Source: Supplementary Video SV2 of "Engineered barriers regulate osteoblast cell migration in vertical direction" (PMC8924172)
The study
The authors culture MC3T3-E1 mouse osteoblast cells on moulded PDMS (silicone) platforms carrying barriers 1 to 25 µm tall, some with guiding patterns on the lower surface, and track how the cells behave when they meet a change in height.

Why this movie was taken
It gives time-lapse views of cells at vertical barriers of two heights. Left panel (a): 10 µm barrier; right panel (b): 25 µm barrier. Both are greyscale transmitted- or reflected-light views without fluorescent markers (the exact optical mode is not stated), seen from above. In (a) labels mark the upper surface ("Top", left) and the lower surface ("Bottom", right), which carries the striped grating (designed as 5 µm ridges, 5 µm spacing, 1 µm thick). Panel (b) has no such labels but appears to be laid out the same way. The dark or bright vertical line is the barrier edge. Images were taken every 5 min; printed clocks run from 0 to 515 min in (a) and to 445 min in (b). Scale bars 20 µm.

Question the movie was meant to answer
What do cells do when they meet a vertical barrier, along what path and over what time, and does this differ between the two heights?

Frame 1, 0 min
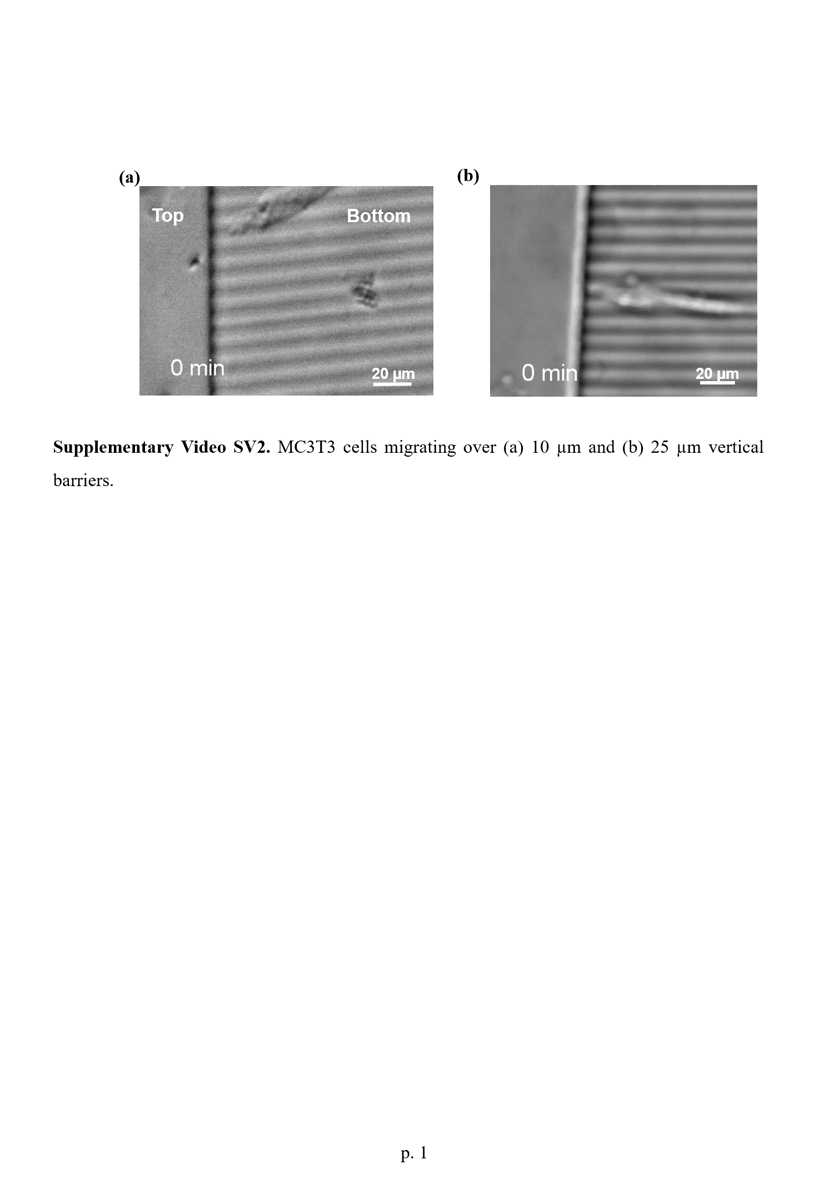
MC3T3-E1 cells are mouse pre-osteoblasts, adherent cells that crawl by pushing out actin-rich lamellipodia and filopodia, gripping the substrate through integrin adhesions, and using actomyosin contraction to pull the body forward and release the rear. On gratings these cells align with the ridges, and more strongly as the grooves deepen from 0.15 to 4.5 µm (PMC7672072), so 1 µm ridges should guide them only partly. Here the ridges lead to the wall, so guidance should deliver cells to it. Climbing then requires the front to find adhesion on a vertical face, bend the cytoskeleton and nucleus around two corners, and pull the rear up. The experiment asks whether a wall of 10 or 25 µm changes that outcome, path or timing.

At the start, a cell lies on the lower surface near each wall. By the 10 µm barrier, a fairly broad cell lies oblique to the ridges, its ragged, probably protrusive end within about 10 µm of the edge, so guidance is incomplete. By the 25 µm barrier, the cell is strongly aligned: its thicker body and tapered front almost reach the wall. A long, thin extension runs back along the ridges out of view; it may be the cell's own tail or a second cell in line behind it. One frame cannot prove direction. Neither cell has visibly reached the upper surface.

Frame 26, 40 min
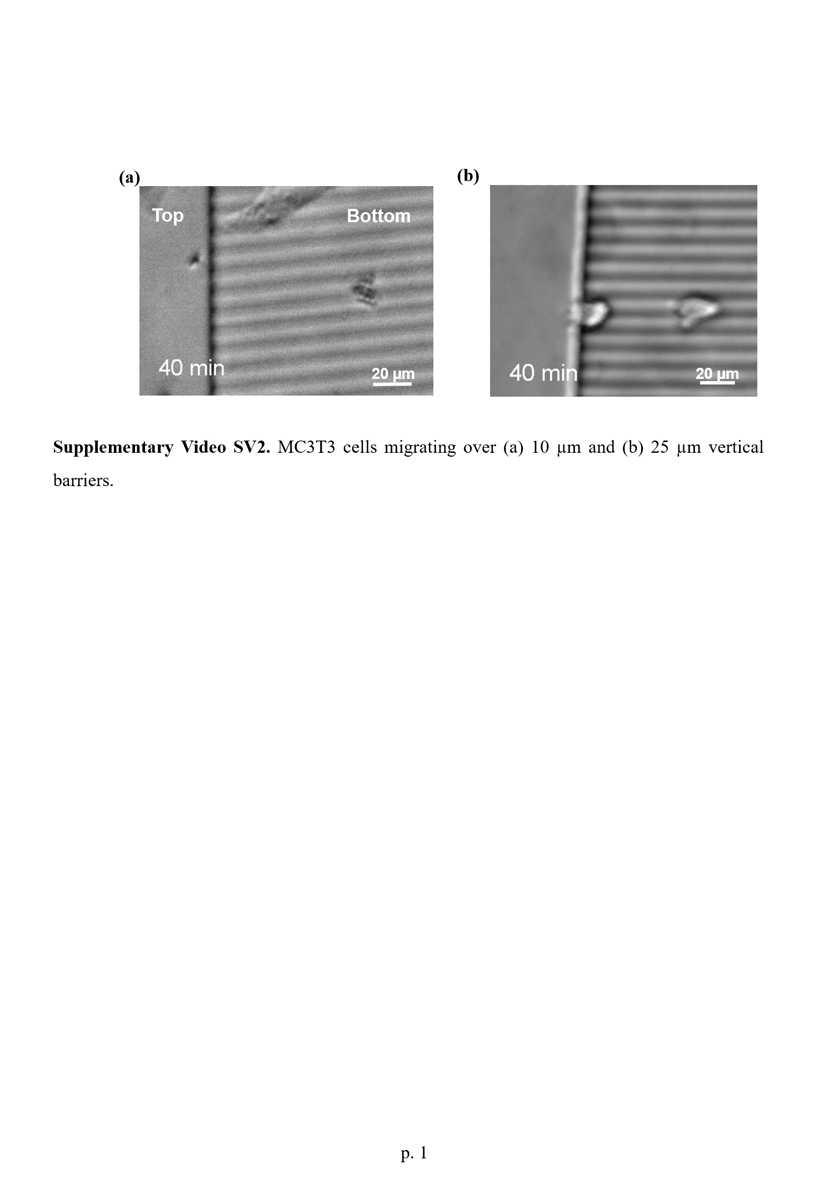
By the 25 µm barrier, the leading cell anchors its front at the wall and then pulls in its rear: its tapered tip reaches the edge by 10-15 min, and between 15 and 20 min the stretched body shortens into a compact mass against the wall. Such quick shortening probably reflects actomyosin contraction once the rear adhesions let go. The cell then shifts roughly 25 µm along the wall by 40 min, with small extensions at or just over the edge from 25 min on. It may be probing for a foothold, but the body has not crossed.

A second, rounded body is visible behind it by 15 min and is separate by 20 min; it later changes shape and moves toward the wall, so it is probably another cell. Two touching cells or recently divided sisters would both fit; no division is visible.

By the 10 µm barrier, the cell's front edge comes within about 5 µm of the wall around 25-30 min, then withdraws, so the lower wall has not yet been tested.

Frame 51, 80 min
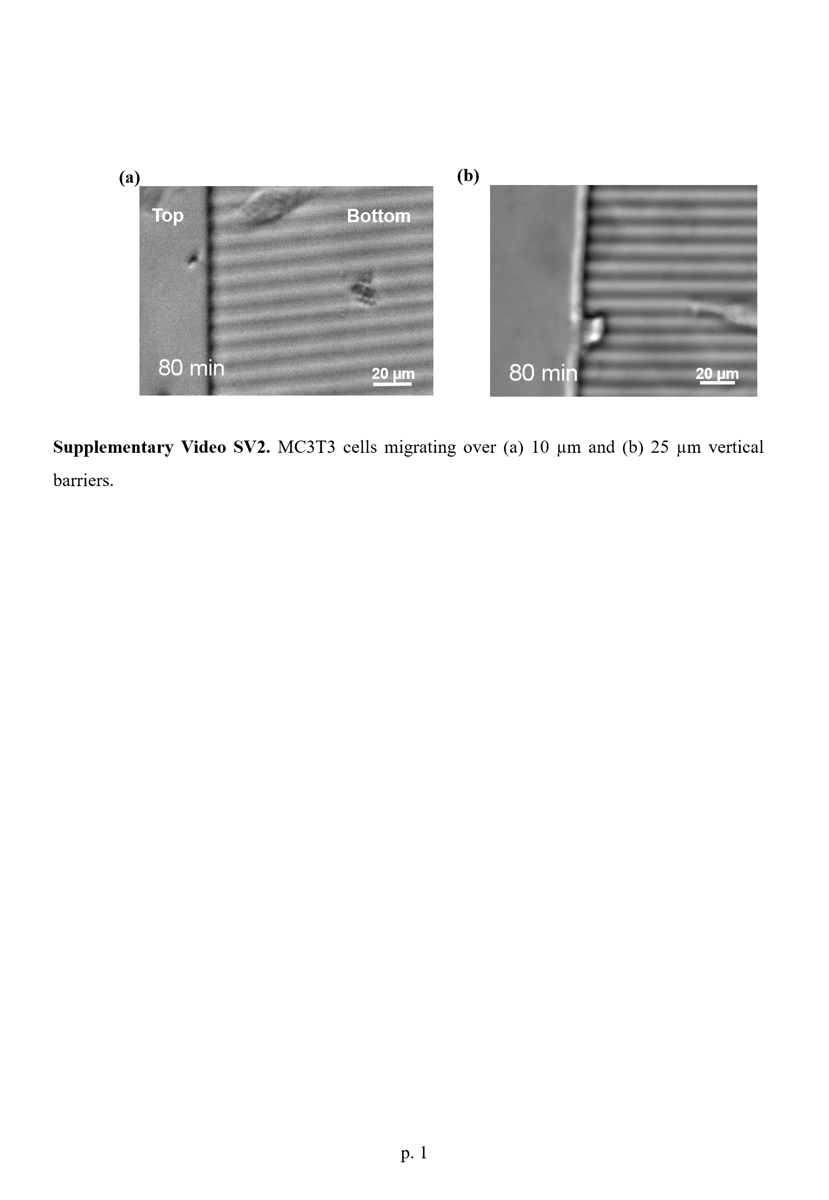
The osteoblast at the 25 µm barrier stays engaged with the wall without climbing it. It remains compact, which suggests few spread adhesions on the floor, and slips about 8-10 µm along the wall, mostly after 65 min. Its faint extension at the edge comes and goes, so probing probably has not found a grip strong enough to pull the body and nucleus upward.

Its neighbour moves a little farther wallward until 45 min, then reverses, travelling away along the ridges at nearly 2 µm/min until about half of it has left view. Between 65 and 70 min it sends a thin process back toward the wall by about 20 µm, and the tip then holds. Fresh protrusion or repolarisation would explain this better than a trailing fibre, since none was visible at 65 min.

At the 10 µm barrier, the cell's front is blunter and slightly withdrawn, still without wall contact. A faint texture at the far margin of the upper surface may be another cell.

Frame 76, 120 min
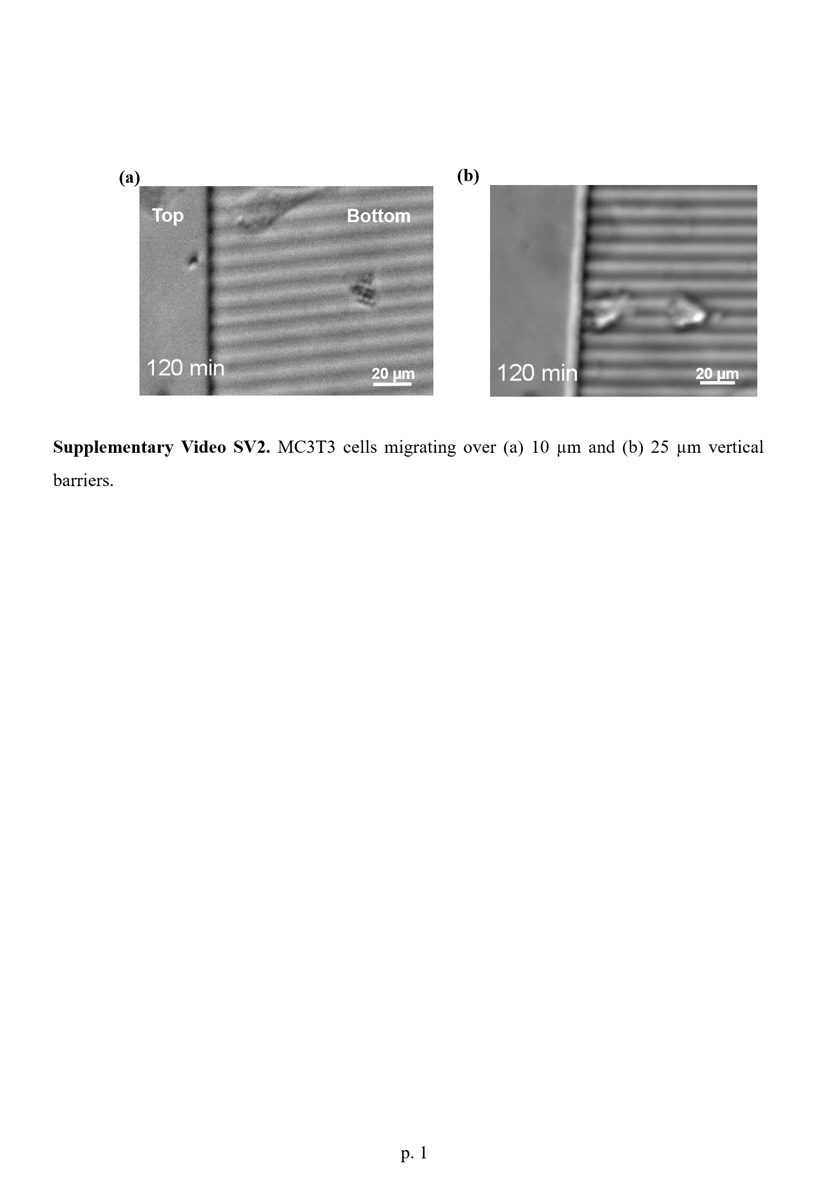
The neighbouring osteoblast by the 25 µm barrier completes its repolarisation: the process it sent wallward becomes its new front, and the body follows. The tip thickens by 90 min, then within about 5 min the rear pulls in by at least 20 µm, leaving a compact cell where the tip had been. A held front adhesion, rear release and actomyosin contraction would explain this fast step. The cell then advances only slightly, staying over 40 µm from the wall.

The osteoblast at the wall changes from compact to ragged and elongated between 95 and 105 min. It moves about 8 µm back along the wall, undoing its earlier slip, and spreads roughly 20 µm out along the ridges while apparently keeping a narrow contact at the edge. It is probably regripping the floor after failing to climb; attraction toward its neighbour is possible but untested.

At the 10 µm barrier, the cell's front briefly sharpens, then blunts again, without reaching the wall.

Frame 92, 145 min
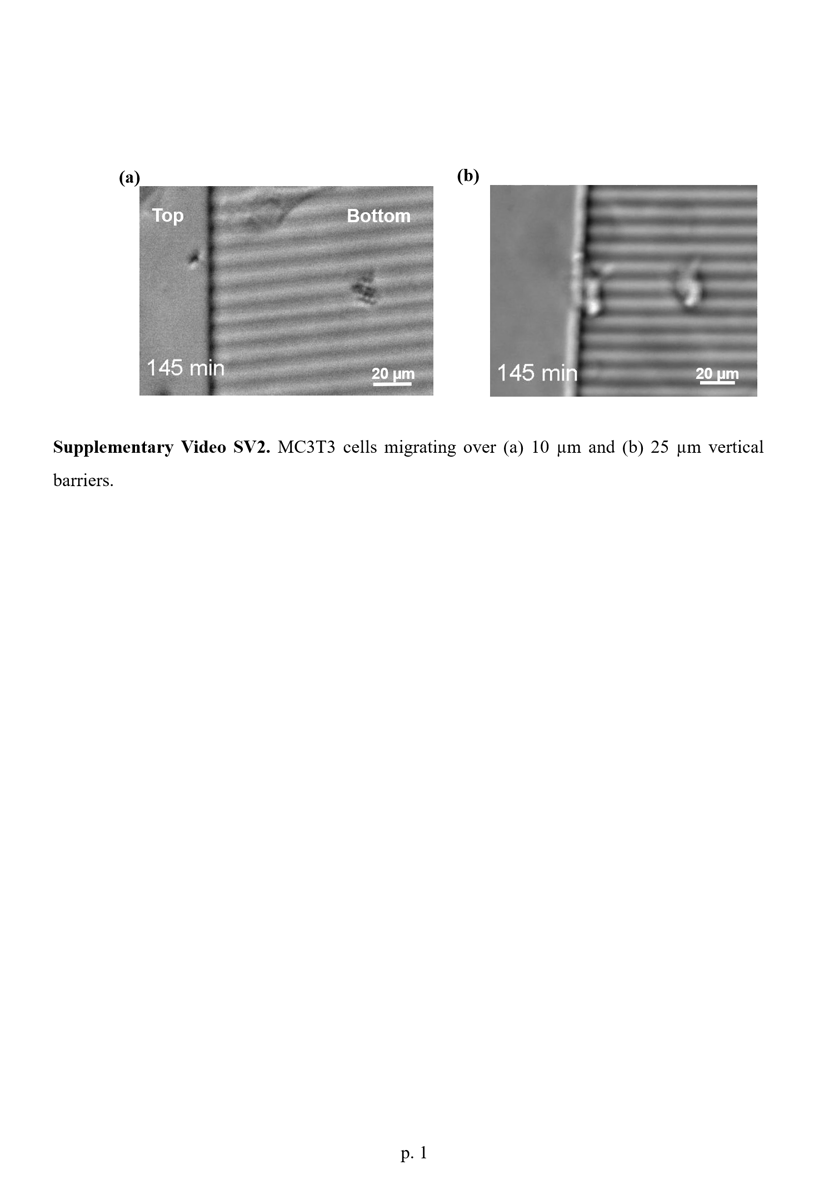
The two osteoblasts by the 25 µm barrier briefly reach toward each other, then pull apart and round up. At 125 min the wall cell has moved slightly off the edge and a thin, apparently continuous link joins it to its neighbour. By 130 min the wall cell has contracted back against the wall, and by 135 min both are compact. Touch-triggered retraction (contact inhibition of locomotion) would fit, but so would the cycles of spreading and contraction already seen.

The wall cell then makes its most extended attempt at the edge so far: from 140 to 145 min it flattens and stretches roughly 20 µm along the wall, with small projections on the rim. These probably seek adhesion on the wall or upper corner; the cell body remains below. The neighbour re-spreads across the ridges, showing that guidance does not fix the orientation of a weakly spread cell.

At the 10 µm barrier, the cell still makes no lasting advance to the wall.

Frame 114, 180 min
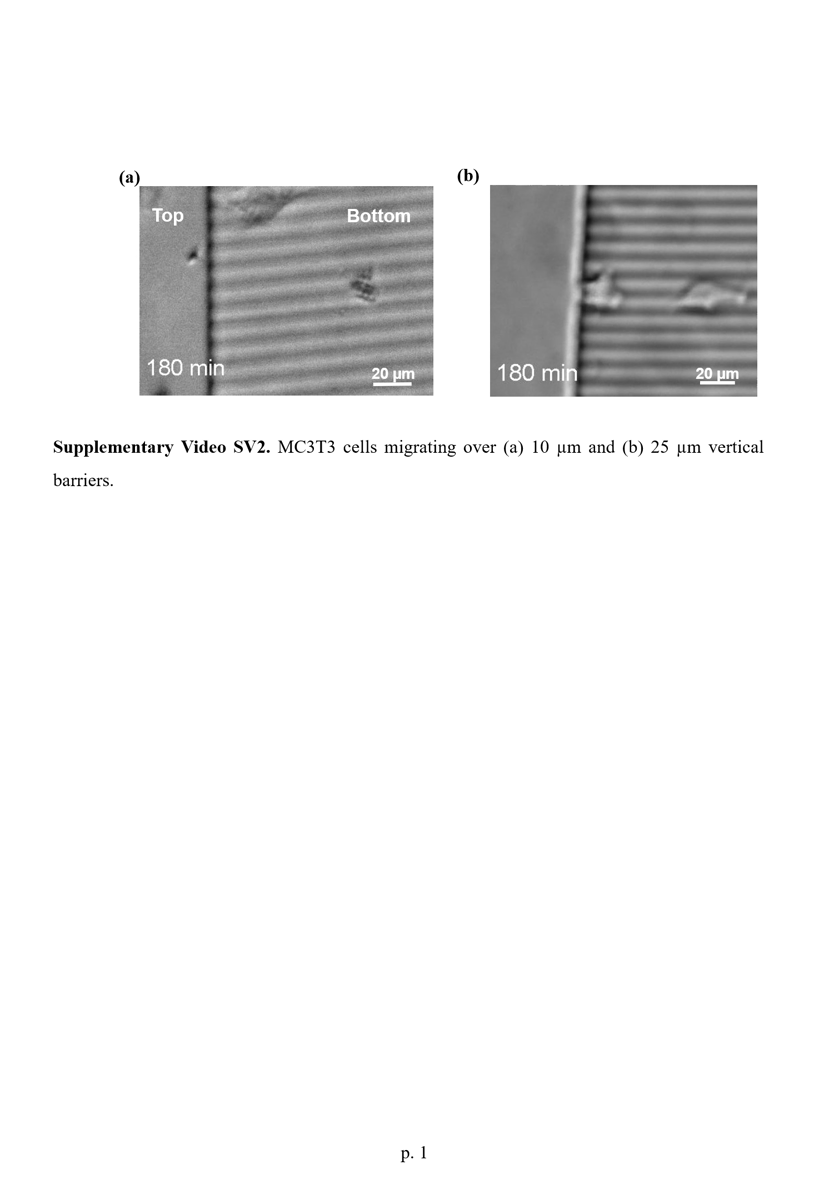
The osteoblast at the 25 µm barrier gives up its spread along the wall and turns back to gripping the floor. Its rim projections are still present at 150 min, but by 155 min the body has contracted into a compact mass, suggesting that the upper contacts could not bear the load. Faint extensions reappear at the edge at 165 min and reach just past it at 175 min, but do not last. By 180 min the cell has re-spread about 20 µm along the ridges, still touching the wall. This second spread-and-contract cycle makes a lasting foothold, rather than protrusion itself, the probable limit.

Its neighbour branches briefly across the ridges, rounds up by 160 min, then elongates along them to about 35 µm by 180 min. Guidance thus seems to return as the cell re-spreads, but its extension points mainly away from the wall.

At the 10 µm barrier, the cell's front broadens, and its thin leading margin comes within about 3-5 µm of the wall at 175-180 min, without clear contact. A dark patch at the far margin of the upper surface may be another cell.

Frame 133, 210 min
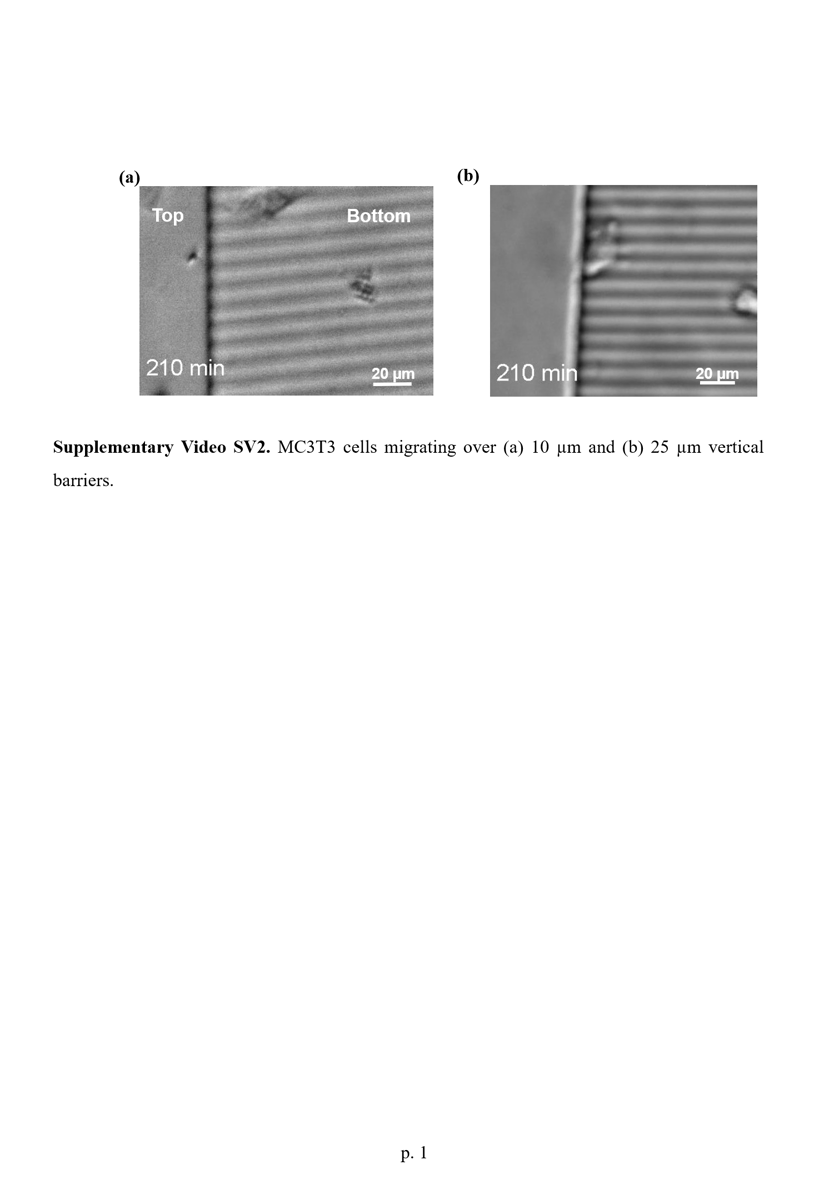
The osteoblast at the 25 µm barrier makes another failed climbing attempt, then redirects its spreading along the foot of the wall. It drops its grip on the floor, becoming compact by 185 min. From 190 to 205 min it keeps small projections at or just over the rim, clearest around 195 min, while its body stays below and partly re-spreads along the ridges. By 210 min those projections are no longer evident; the cell has flattened to about 30 µm along the wall, its centre shifted by about 25 µm since 190 min. The front probably gains brief contact with the upper corner, but too little adhesion to carry the nucleus and body up.

Its neighbour migrates away along the ridges through cycles of rounding and elongation. Between 205 and 210 min its trailing process pulls in by nearly 20 µm, leaving it compact at the field margin, consistent with rear release and contraction.

At the 10 µm barrier, the cell's thin leading margin stays close to the wall until about 195 min, then draws back to roughly 7 µm while the thicker body becomes more compact, so the approach seen at 180 min was not sustained.

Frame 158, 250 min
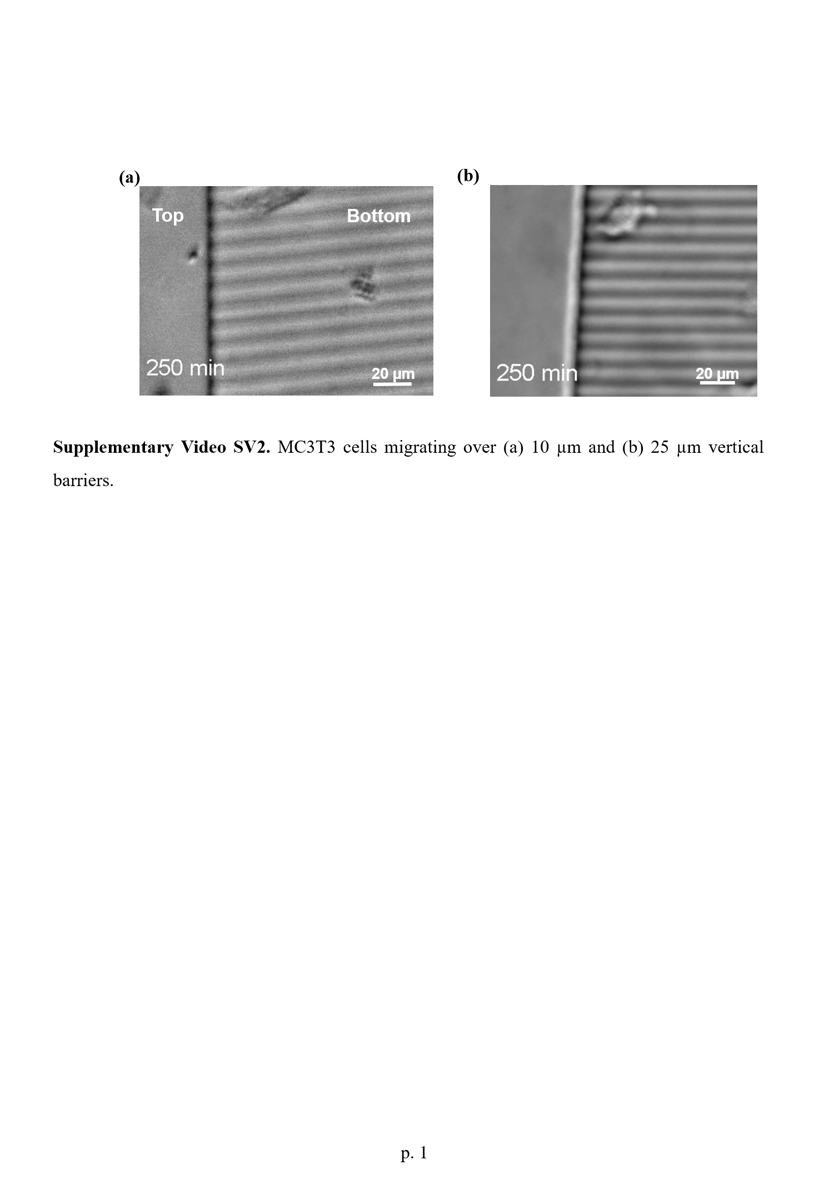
The osteoblast at the 25 µm barrier pulls its body off the wall after one more attempt at the rim. By 215 min it sends a thin process obliquely from the end of its body to just past the edge, probably touching the upper surface. The process draws back to the rim by 220 min and is gone by 225 min, and by 230 min the cell is compact against the foot of the wall. It then extends two arms away from the wall at 235 min, and by 240 min the body has left it. By 250 min it has re-spread obliquely across the ridges to about 30 µm, but a thin process still ends at or very near the foot of the wall, so it has not clearly let go. Floor adhesions on its far side probably outcompeted the weak rim contacts, so traction pulled the body back rather than up.

Its neighbour briefly extends wallward at 215 min, then mostly leaves view.

At the 10 µm barrier, the cell's body thins and lies obliquely, while a flat, faint leading margin stays mostly about 5-8 µm from the wall, still without lasting contact, so the two heights cannot yet be compared.

